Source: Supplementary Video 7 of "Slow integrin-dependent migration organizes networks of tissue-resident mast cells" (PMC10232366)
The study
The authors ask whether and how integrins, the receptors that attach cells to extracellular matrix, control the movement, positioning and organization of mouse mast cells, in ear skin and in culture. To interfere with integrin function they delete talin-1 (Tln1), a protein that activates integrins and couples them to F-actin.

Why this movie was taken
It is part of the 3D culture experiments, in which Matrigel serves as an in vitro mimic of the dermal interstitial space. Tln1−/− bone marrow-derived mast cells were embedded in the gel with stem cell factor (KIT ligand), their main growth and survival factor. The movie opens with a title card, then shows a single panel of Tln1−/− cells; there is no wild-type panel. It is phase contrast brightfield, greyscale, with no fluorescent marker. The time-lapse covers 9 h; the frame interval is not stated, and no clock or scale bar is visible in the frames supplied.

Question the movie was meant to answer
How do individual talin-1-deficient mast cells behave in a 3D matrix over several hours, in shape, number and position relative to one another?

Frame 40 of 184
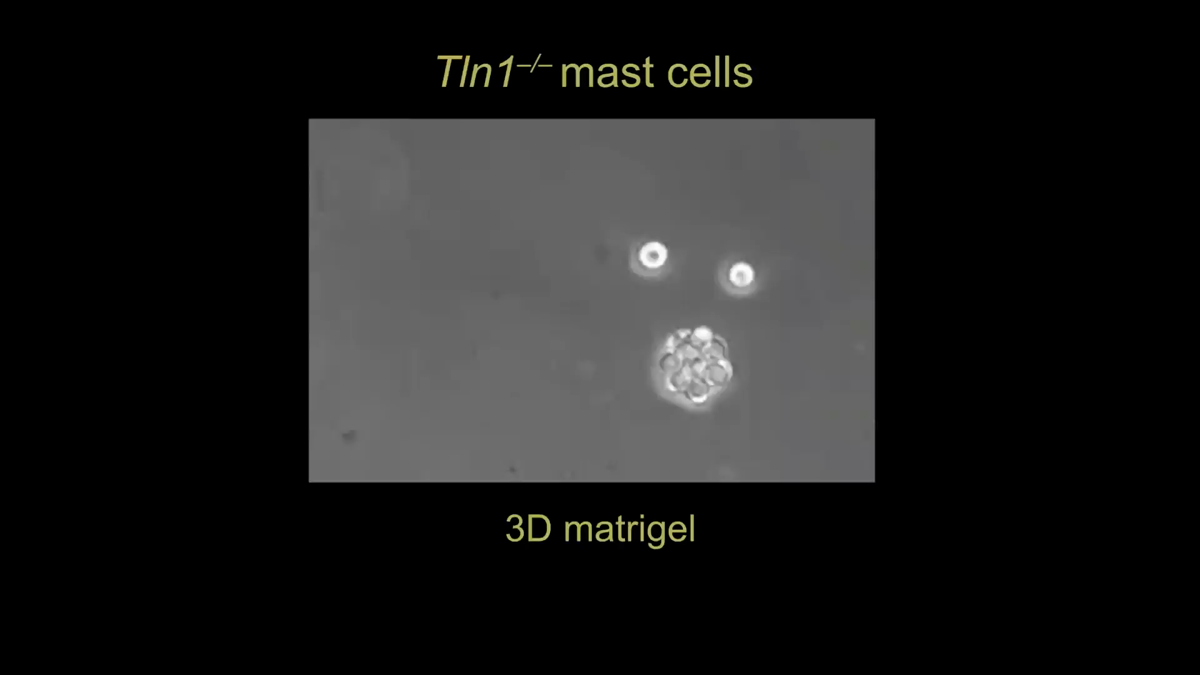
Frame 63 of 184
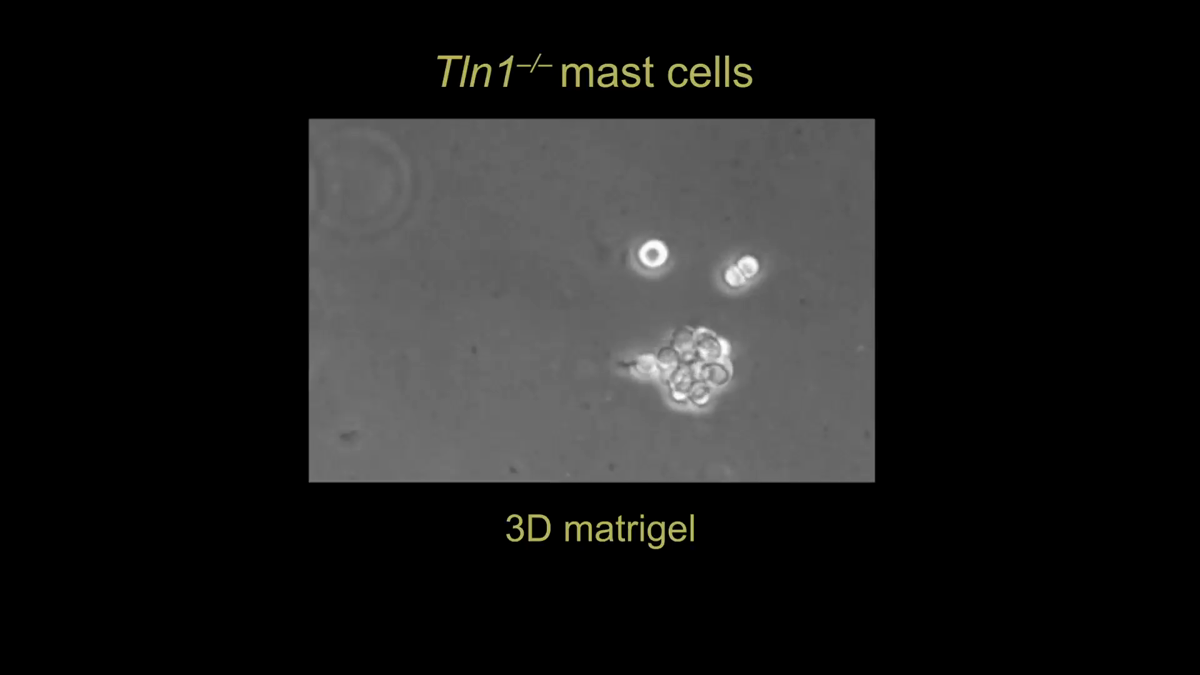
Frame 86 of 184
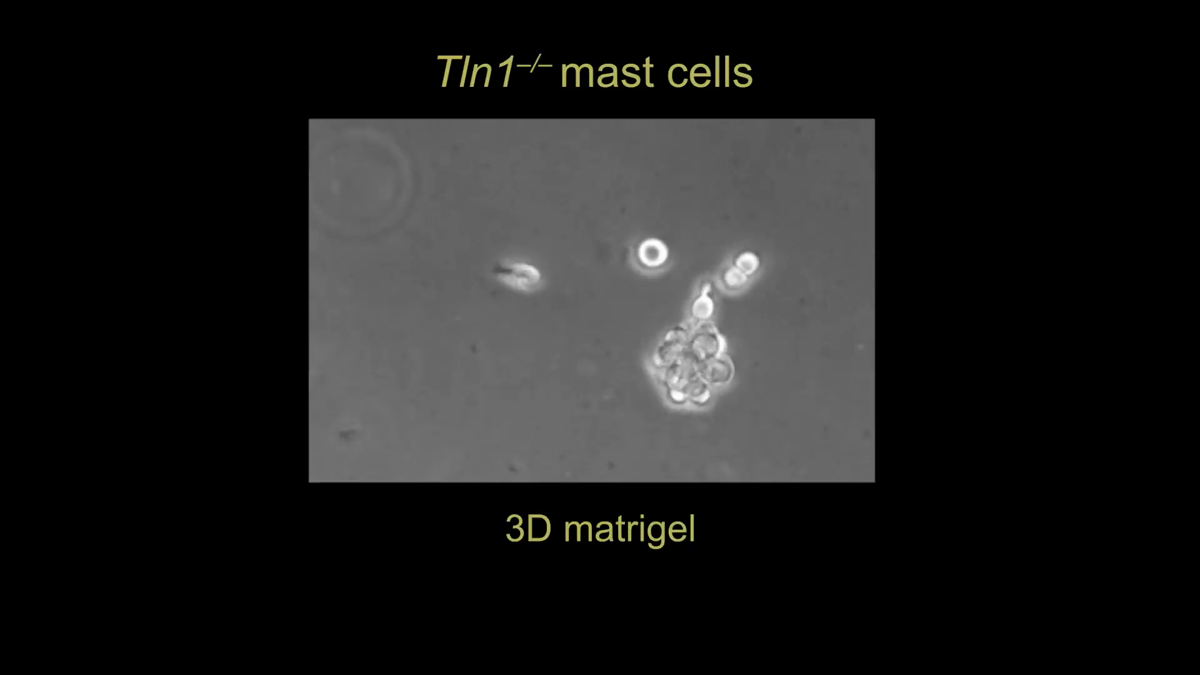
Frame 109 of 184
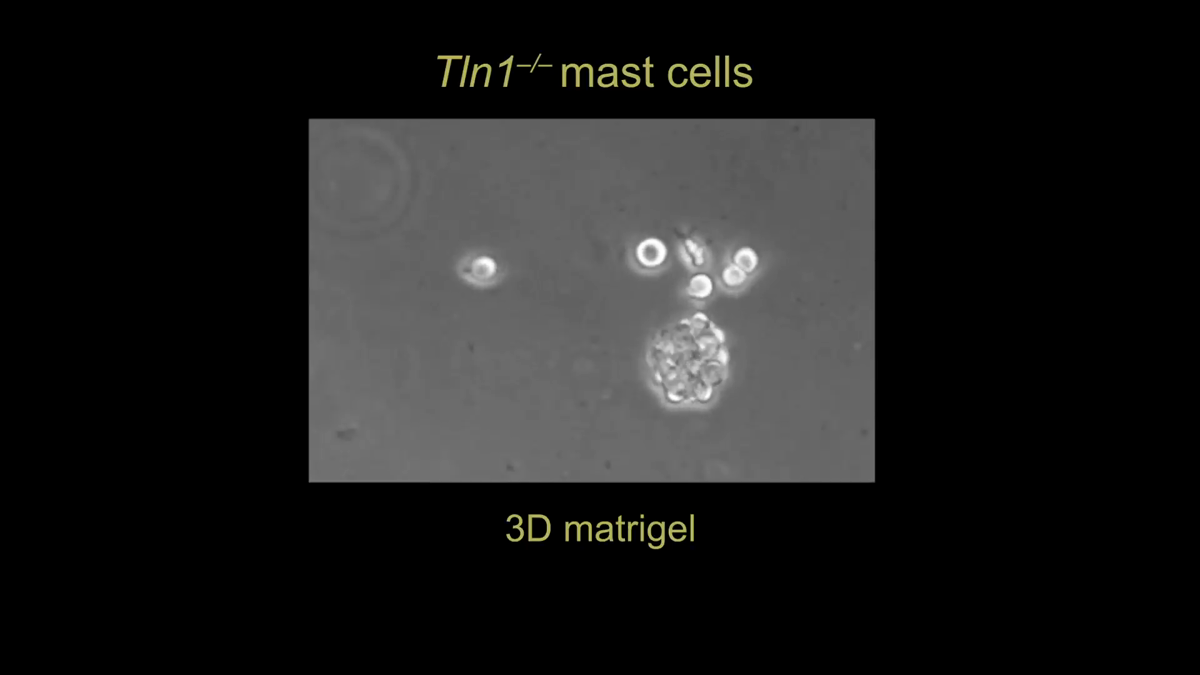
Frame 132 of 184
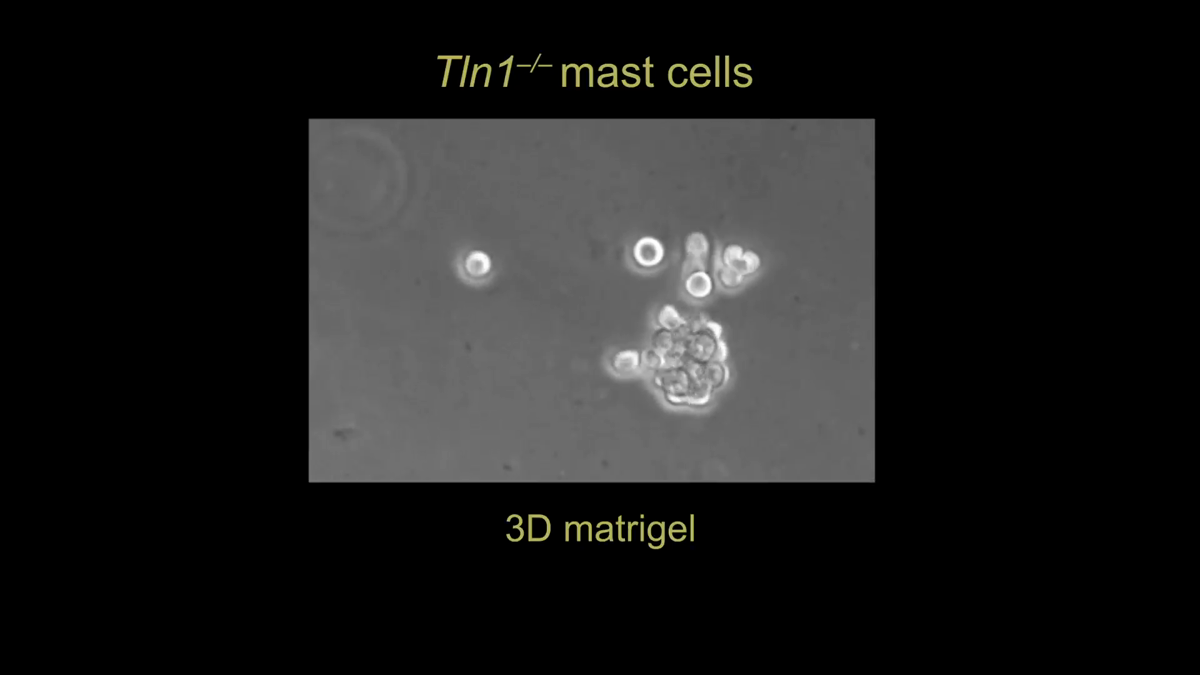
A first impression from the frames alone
A third Tln1−/− cell leaves fast along the route the second cell opened slowly. Frames: the second cell needs roughly frames 74–90 to pull its body out behind a knobbed process. The third crosses the same gap in frames 99–101, reaches the round second cell and passes it by 106–109. Inference: the first mover may leave a softened or opened track that lets a cell lacking the integrin–actin clutch move cheaply, so escape would be cooperative. Alternatives: the third cell is simply more motile, it crawls on the second cell by cell–cell adhesion, or it follows a soluble cue.

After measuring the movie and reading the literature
Second escape crosses faster, but no track shown
One talin-less mast cell took nearly seven hours to leave its clump and another then crossed the same gap within about an hour and went past it, but of three cells leaving at or beside a used exit only this one was fast, and one cell crossed untouched gel just as quickly, so nothing shows that the earlier cell opened a path.

The claimed cause, a path opened by one cell for the next, cannot be tested in this film: the gel is unlabelled, only one follower was fast, and frames are most likely 20 minutes apart. What remains is a description and a count.

Mast cells without talin-1 cannot couple integrins to actin. In Matrigel most stay round and divide into clumps; the authors note that rare cells still crawl out.

The sequence is there. The second cell pushes out a knobbed process at frames 71–72, frees its body by about frame 91, and stops. The third is a cap on the clump at frame 99, in the gap at 100, on the second cell at 101 and clear of it by 109–110. Nothing looks spliced.

The time scale needs correcting. Extended Data Fig. 6g shows the same field turned by 90 degrees, and its stated times match the frames at 20 minutes each. The film most likely covers 48 h, not 9 h, which also puts the satellite's divisions about 18 h apart. The second cell then took nearly seven hours and the third under about an hour.

Five exits can be compared. Without a visible predecessor, one of two was fast: the first cell was out in about nine frames and crossed unvisited gel at about 9 px per frame. At or beside a used exit, one of three was fast; the other two lingered at the clump. So speed does not need a predecessor, and a used exit did not ensure it. In one clump of Video 6, quick excursions occur with no slow opener seen.

Three measurements go the other way. The third cell's exit is the quickest of all. It lies on the second cell's line. And its body slowed to about 2 px per frame near the limit reached by the second cell's process, although its front had kept about 6 px per frame for some 30 px beyond that limit. A corridor that closes within hours would fit, as would crawling along the second cell. A search for a remnant in gel found none but had no positive control.

My best reading, at about 55%, is that cells differ in a passing motile state; a conditioned track I put at about 15%. The authors' track panel already draws the overlapping short and long paths without comment. Leader-made channels are known in carcinoma cells. Many clumps with labelled gel and finer sampling would be needed.

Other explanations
1. Softened or opened track left by cell 2 (about 15%). For: same line; quickest exit, about 9 frames (3 h) after cell 2 left; body slows near the limit of cell 2's process. Against: cell 1's speed without a predecessor; 2 of 3 exits at or beside used sites slow; front keeps its speed about 30 px beyond cell 2's reach. The slow cell at cell 1's exit came about 30 frames (10 h) later, so a track could have closed. No track is visible where cell 1 passed: texture 1.14→1.64 and 0.70→0.86, controls 1.08→1.40, 0.96→1.46, 0.46→0.92, 0.73→1.43. That test found nothing but had no known track as a positive control, so it does not count against a track.

2. Cell 3 crawls along cell 2 by contact (about 15%). For: overlap at frames 101–107, and a return past cell 2. Against: in one focal plane overlap may mean different depths; the front went on fast beyond cell 2.

3. Soluble or spatial cue, or a weak spot in the gel (about 8%). For: several exits on that side. Against: cell 1 left the other way and cell 3 came back.

4. Identity swap, cell 2 being the one that moves on (about 7%). For: full overlap at frames 101–104 with 20 min sampling. Against: the round cell keeps similar place and size (bright area 344–484 px at frames 88–99 except 556 at 95; 433–493 at 109–117), and the authors' tracks fit one cell staying and one passing.

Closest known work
Nearest opened: PMC10232366 (source, opened): same film, both paths drawn, no leader–follower claim. What is left as new is only the comparison of exit times, from five exits.

PMC12716403 (opened in passages): breast cancer leader cells make collagen microchannels and separated followers keep their direction. Same: leader and follower on one path. Differs: collagen I, MMP14-high leaders, integrin signalling.

PMC6175826 (opened in passages): carcinoma cells in plastic gels open channels with narrow protrusions, then move through; channels last, 2–3 µm wide at the base. Same: slow protrusion before movement. Differs: channels imaged, β1-integrin-dependent, the cell uses its own channel.

PMC8257581 (opened in passages): long-lived footprints on fibronectin; fresh cells on conditioned surfaces move faster. Differs: adhesive 1D/2D surface, epithelial cells.

PMC8963880 (opened in passages): talin-deficient macrophages in Matrigel; no track following in the passages read.

PMC10980809, PMC9110550 (titles and abstracts only): ready-made channels guide migration.

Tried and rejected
- Splice, repeated frames or stage jump: rejected.
- Residual track where cell 1 passed: none seen, but without a positive control, so it counts neither way.
- Gate intensity alone as a timer for cell 3: raised by halos before frame 99; used with frame reading.
- The 9 h time base: set aside for 20 min/frame.
- My earlier point that cell 3 simply carried on into unvisited gel: narrowed, because only its front kept its speed there and the body slowed.
- Cell 1 centroids after about frame 95 include neighbouring structures in the box; not used.

